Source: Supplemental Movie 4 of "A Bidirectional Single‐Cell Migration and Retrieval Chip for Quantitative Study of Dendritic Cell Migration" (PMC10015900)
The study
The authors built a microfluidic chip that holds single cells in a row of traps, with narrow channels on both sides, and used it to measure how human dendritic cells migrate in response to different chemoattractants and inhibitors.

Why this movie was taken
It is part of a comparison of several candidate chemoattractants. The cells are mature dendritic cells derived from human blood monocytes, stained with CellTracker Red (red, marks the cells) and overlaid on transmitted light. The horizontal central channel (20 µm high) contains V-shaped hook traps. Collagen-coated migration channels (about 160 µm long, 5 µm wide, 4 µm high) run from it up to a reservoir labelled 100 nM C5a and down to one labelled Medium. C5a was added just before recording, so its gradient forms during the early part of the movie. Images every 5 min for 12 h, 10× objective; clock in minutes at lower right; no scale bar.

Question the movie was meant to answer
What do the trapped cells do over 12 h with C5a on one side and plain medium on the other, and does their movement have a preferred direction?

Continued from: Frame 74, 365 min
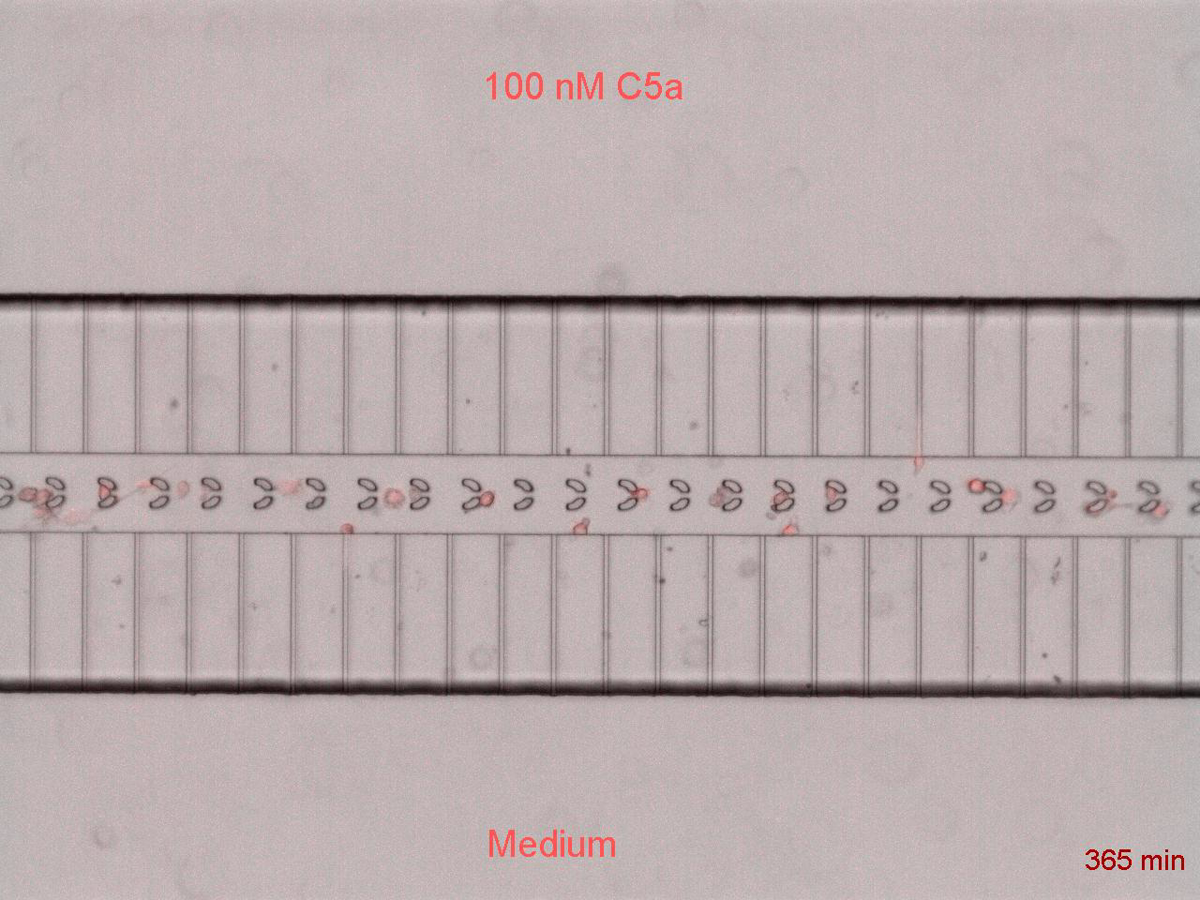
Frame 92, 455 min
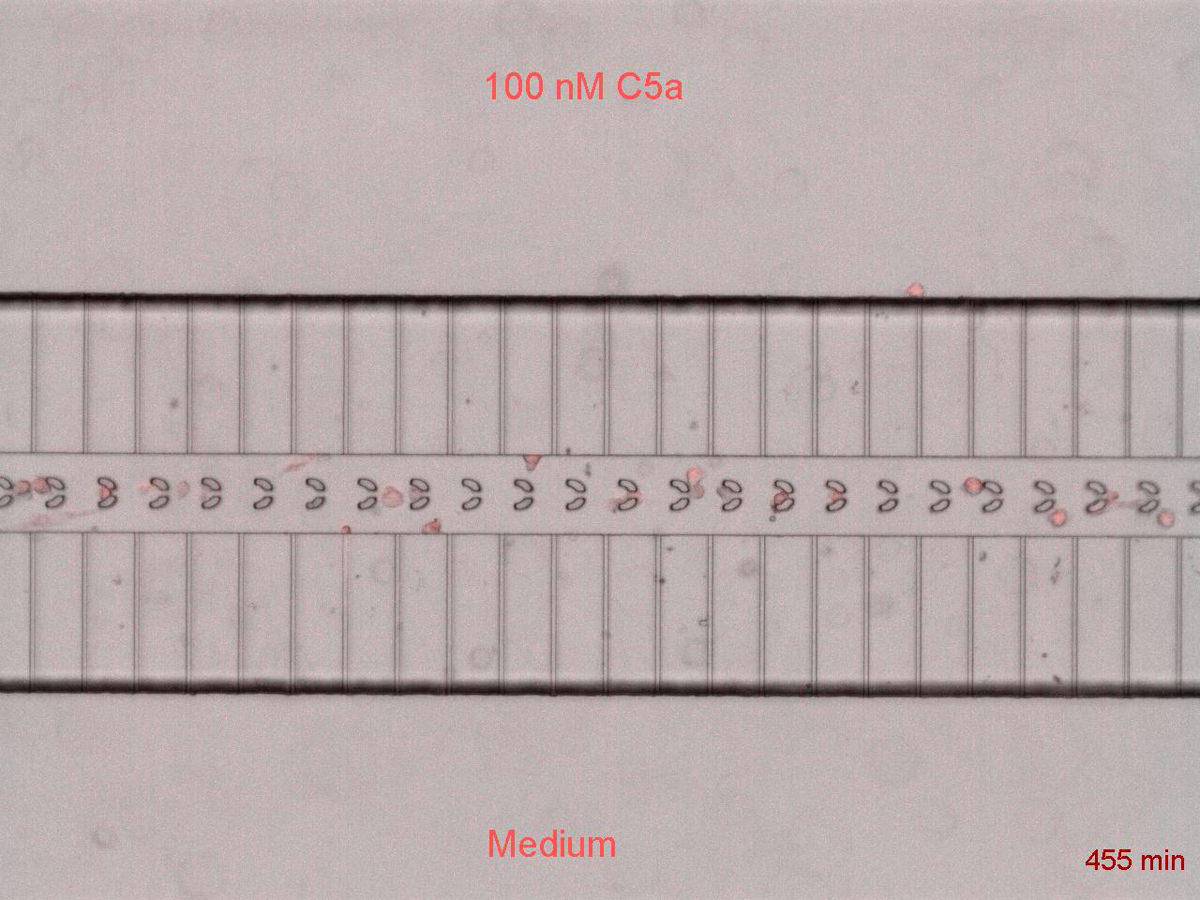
One dendritic cell has now made the first complete crossing, squeezing through a C5a-side channel and emerging in the C5a reservoir by 455 min. Its body followed the exploratory process: by 395 min the cell was stretched inside the passage, its rear then advanced steadily, and it rounded up outside, the rear averaging roughly 2.6 µm/min. The 5 by 4 µm opening therefore probably admits the nucleus as well as the front, so channel size alone cannot explain the many earlier retreats. Actomyosin contraction probably pushed the rear along, while confinement and the steeper C5a gradient inside may both favour persistence. This cell had earlier probed a medium-side channel, so its final choice need not reflect C5a.

Other cells remain divided. The small cell still holds a medium-side mouth, with its process deepening inside. One at the medium-side wall moved through the hook row to a C5a mouth, and another left that wall for a neighbouring hook. Conversely, one touched the C5a wall near 425 min, then crossed to the medium side within about 25 min, and a hooked cell reached the medium wall and crept along it. A single crossing suits chemotaxis, but chance entry followed by confined crawling remains possible.

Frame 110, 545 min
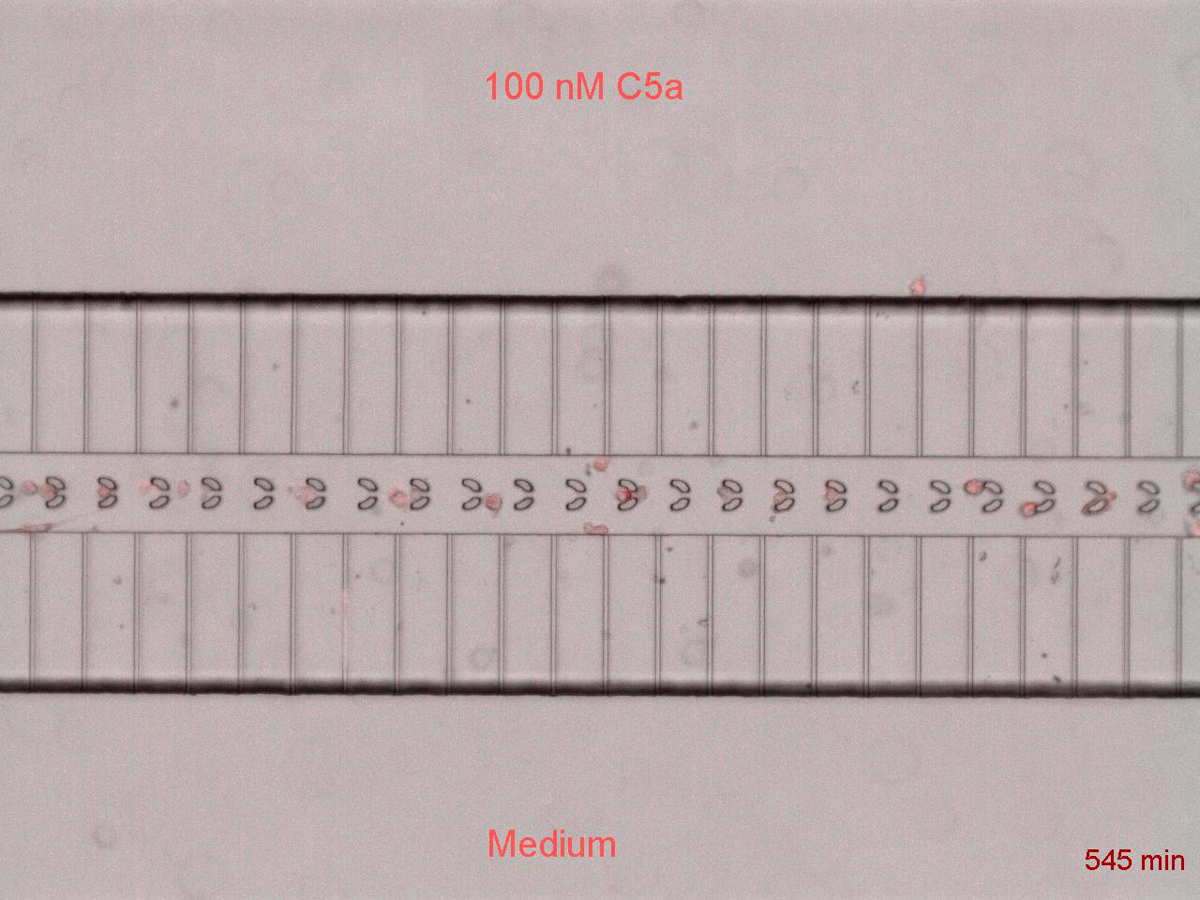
A second dendritic cell has now committed its body to a channel, this time on the medium side. The small cell that had held at its mouth with a process inside disappears from the mouth between 470 and 485 min, as the body follows that process in. By 545 min the faint CellTracker streak lies about 55 to 100 µm inside, its rear advancing at about 1 µm/min, slower than the cell that crossed to C5a. Its thinness suggests a stretched body or perhaps a cell fragment. This migration away from C5a weakens chemotaxis as the explanation for the earlier crossing; confinement alone could sustain crawling once a cell is inside.

The cell that crossed to C5a remains near its exit, alternately stretching and rounding, probably because the gradient flattens in the reservoir.

Elsewhere, one cell left the C5a wall, wove through the hooks and reached the medium wall by 545 min. Another left the medium wall, returned, then moved inward again. A bright cell crept along the C5a wall and met a hooked cell near 515 min, after which one of the pair returned to that wall. Motility remains robust without common steering.

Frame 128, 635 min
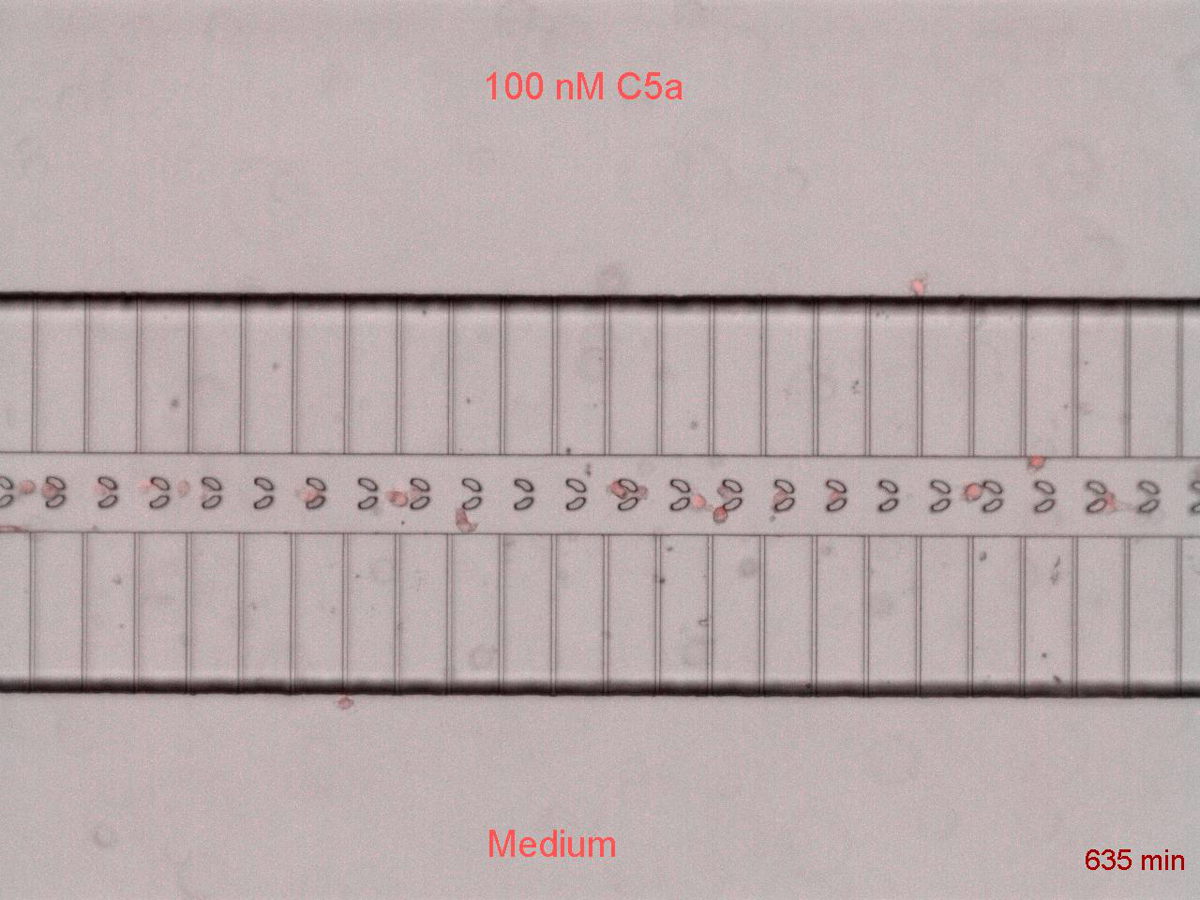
The second complete crossing has gone to plain medium, leaving one finished passage on each side. The cell stretched inside the medium-side channel reached its outlet around 590 to 605 min and was a compact body in the reservoir by 620 min, averaging roughly 1.2 µm/min. A compact body emerging makes my fragment alternative unlikely. Confinement and front-rear polarity could therefore sustain crossing without an attractant, although two cells cannot exclude weak bias. The C5a-side crosser stays by its exit.

In the central channel, one cell left the hooks, touched the C5a wall at about 600 min, then crossed to near the medium wall by 635 min, re-forming its front against the presumed gradient. Conversely, a bright cell visited the C5a wall, withdrew by 605 min and returned.

Two other cells, probably the earlier medium-wall visitor and one from the hook cluster, moved to the next hook together but not continuously joined: at 615 min one touched the C5a wall while the other stayed hooked about 40 µm away, and they converged again by 625 min. Repeated contact may attract or redirect them, but firm adhesion is not shown. Motility remains vigorous after ten hours, arguing against general exhaustion as the reason for poor steering.

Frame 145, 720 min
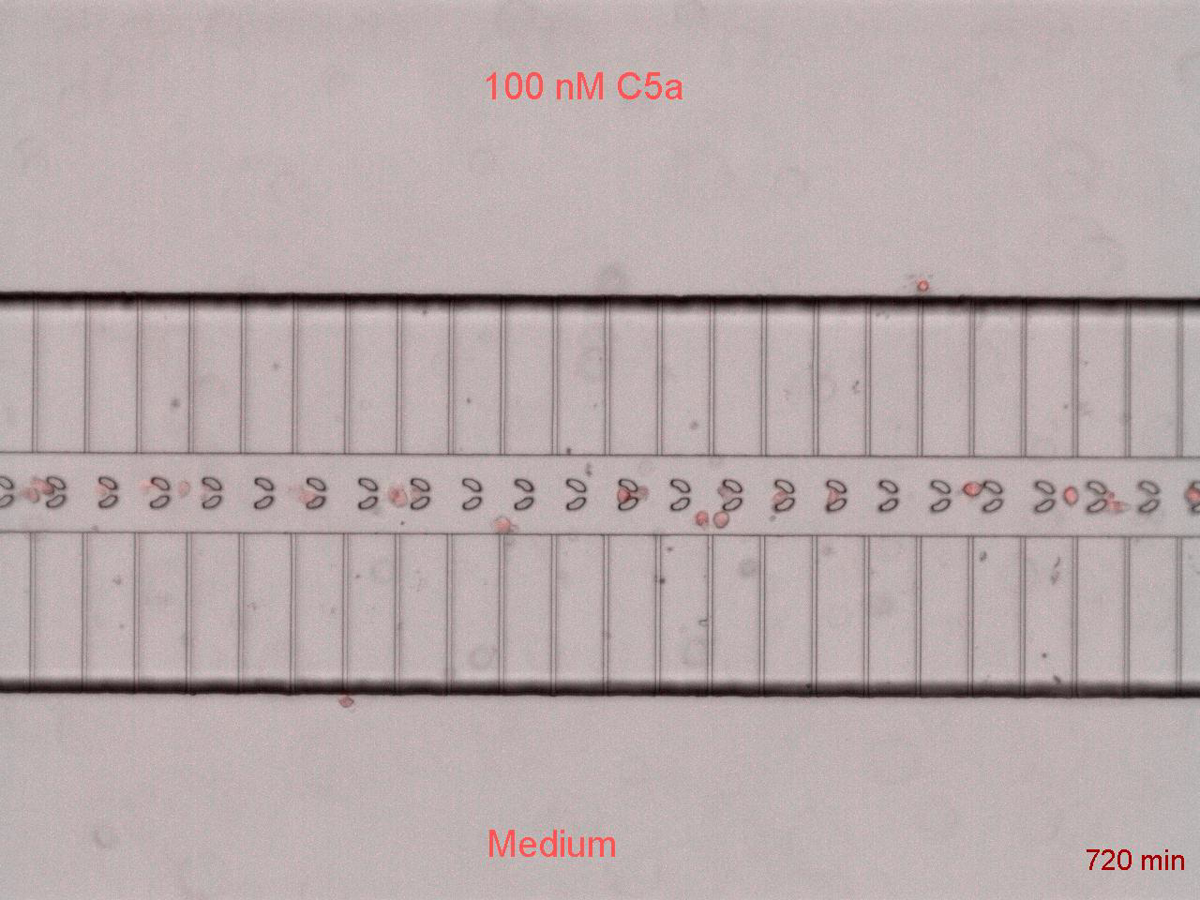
The dendritic cells end the 12 hours still crawling without a shared direction, and no further crossing occurs. The travelling pair went to the medium-side wall, reached the next hook by 690 min, then returned together to near that wall by 720 min, so repeated contact or adhesion probably keeps them together through a reversal. Another medium-wall cell crept about 95 µm along the central channel, then came partway back. The bright C5a-wall visitor had left by 665 min and settled into short back-and-forth movements among the hooks, again without being held by C5a.

The C5a-side crosser became small and rounded by 680 min, with fine particles around it. It is probably blebbing or fragmenting, perhaps dying, while the medium-side crosser stays at its outlet.

With one observed crossing to each side, this movie shows exploratory motility but no detectable C5a preference. In the study's companion recording with 100 nm CCL19-side cells as the comparison, at a source of 100 nM, at least a dozen cells crossed toward CCL19 and none toward medium. The chip and mature dendritic cells can therefore give strong steering, which makes low or desensitised C5aR1 more likely than a general failure to sense gradients. Receptor measurements would test this.

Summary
Mature dendritic cells crawl, probably by coupling actin-driven protrusion to myosin contraction. Biased C5aR1 signalling would have to keep fronts pointed at C5a, and a cell crossing must fit its nucleus through a narrow channel. At 0 min most cells sat compact in their hooks. Within 10–40 min several left, and the first wall visits were all on the C5a side; one cell briefly put a process into a C5a-side channel, but all withdrew. From about 95 to 275 min they flattened, extended thin processes, switched hooks and reversed; one C5a-wall visitor walked to the medium wall by 135 min. One cell probed a medium-side channel at 245–265 min, withdrew, recrossed, sent a process into the opposite C5a-side channel by 365 min, was inside by 395 min and out by 455 min. Another held a process in a medium-side channel from about 290 min, brought its body in around 470–485 min and was outside by 620 min. Most others stayed in the central channel, still motile at 720 min. Confinement probably sustains crawling once a body has entered: in other work mature dendritic cells migrated spontaneously in channels of this width and height (PMC6474329).

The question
The movie answers this partly. The cells leave hooks, explore, reverse and rarely cross. I saw no lasting preference: early C5a-side visits (40 min) gave way to contacts on both walls (275 and 455 min), processes entered channels on both sides, and the final count was one crossing each way. Two crossings cannot exclude a weak bias. The study's companion recordings sharpen this: at least 12 cells crossed toward CCL19, at least 5 toward CXCL12 and 3 toward CCL21, with none seen toward medium. The chip can thus reveal steering by mature cells, and the weak response here is probably specific to C5a. Maturation is known to raise CCR7 and CXCR4 (PMC8348795); low C5aR1 is plausible but untested here. The gradient was not visualised, brief lengthwise flow is likely near 140–150 min, and without a medium-only control the movie cannot show whether C5a changes speed.

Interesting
1. Bringing the body in looks like the slow or reversible step. The medium-side crosser kept a process inside for about three hours before its body entered, then took about 2.2 h to pass; the C5a-side crosser waited about one hour at its mouth and passed in about one. The latter had first withdrawn from a medium-side channel, so a front inside does not ensure commitment. Nuclear squeezing or front competition may limit entry. Confidence is moderate, from two cells. Nuclear and actin reporters, wider channels and Arp2/3 or myosin II inhibitors would test it.

2. Two cells travelled together after about 590 min, parted by about 40 µm at 615 min, rejoined, reversed together and lay side by side near the medium wall at 720 min. Repeated contact, intermittent adhesion or mutual attraction could couple them; chance or flow remain possible. Confidence is low to moderate. Pair-distance statistics against simulated random walkers, plus adhesion blocking, would help.

3. The C5a-side crosser shrank and rounded by 680 min amid fine particles, while the medium-side crosser showed no comparable debris. Squeezing damage, C5a exposure or unrelated death could explain it. Confidence that it deteriorated is moderate; the cause is unknown. Annexin V, a membrane-permeability dye and a DNA-damage reporter across many crossers would separate these.

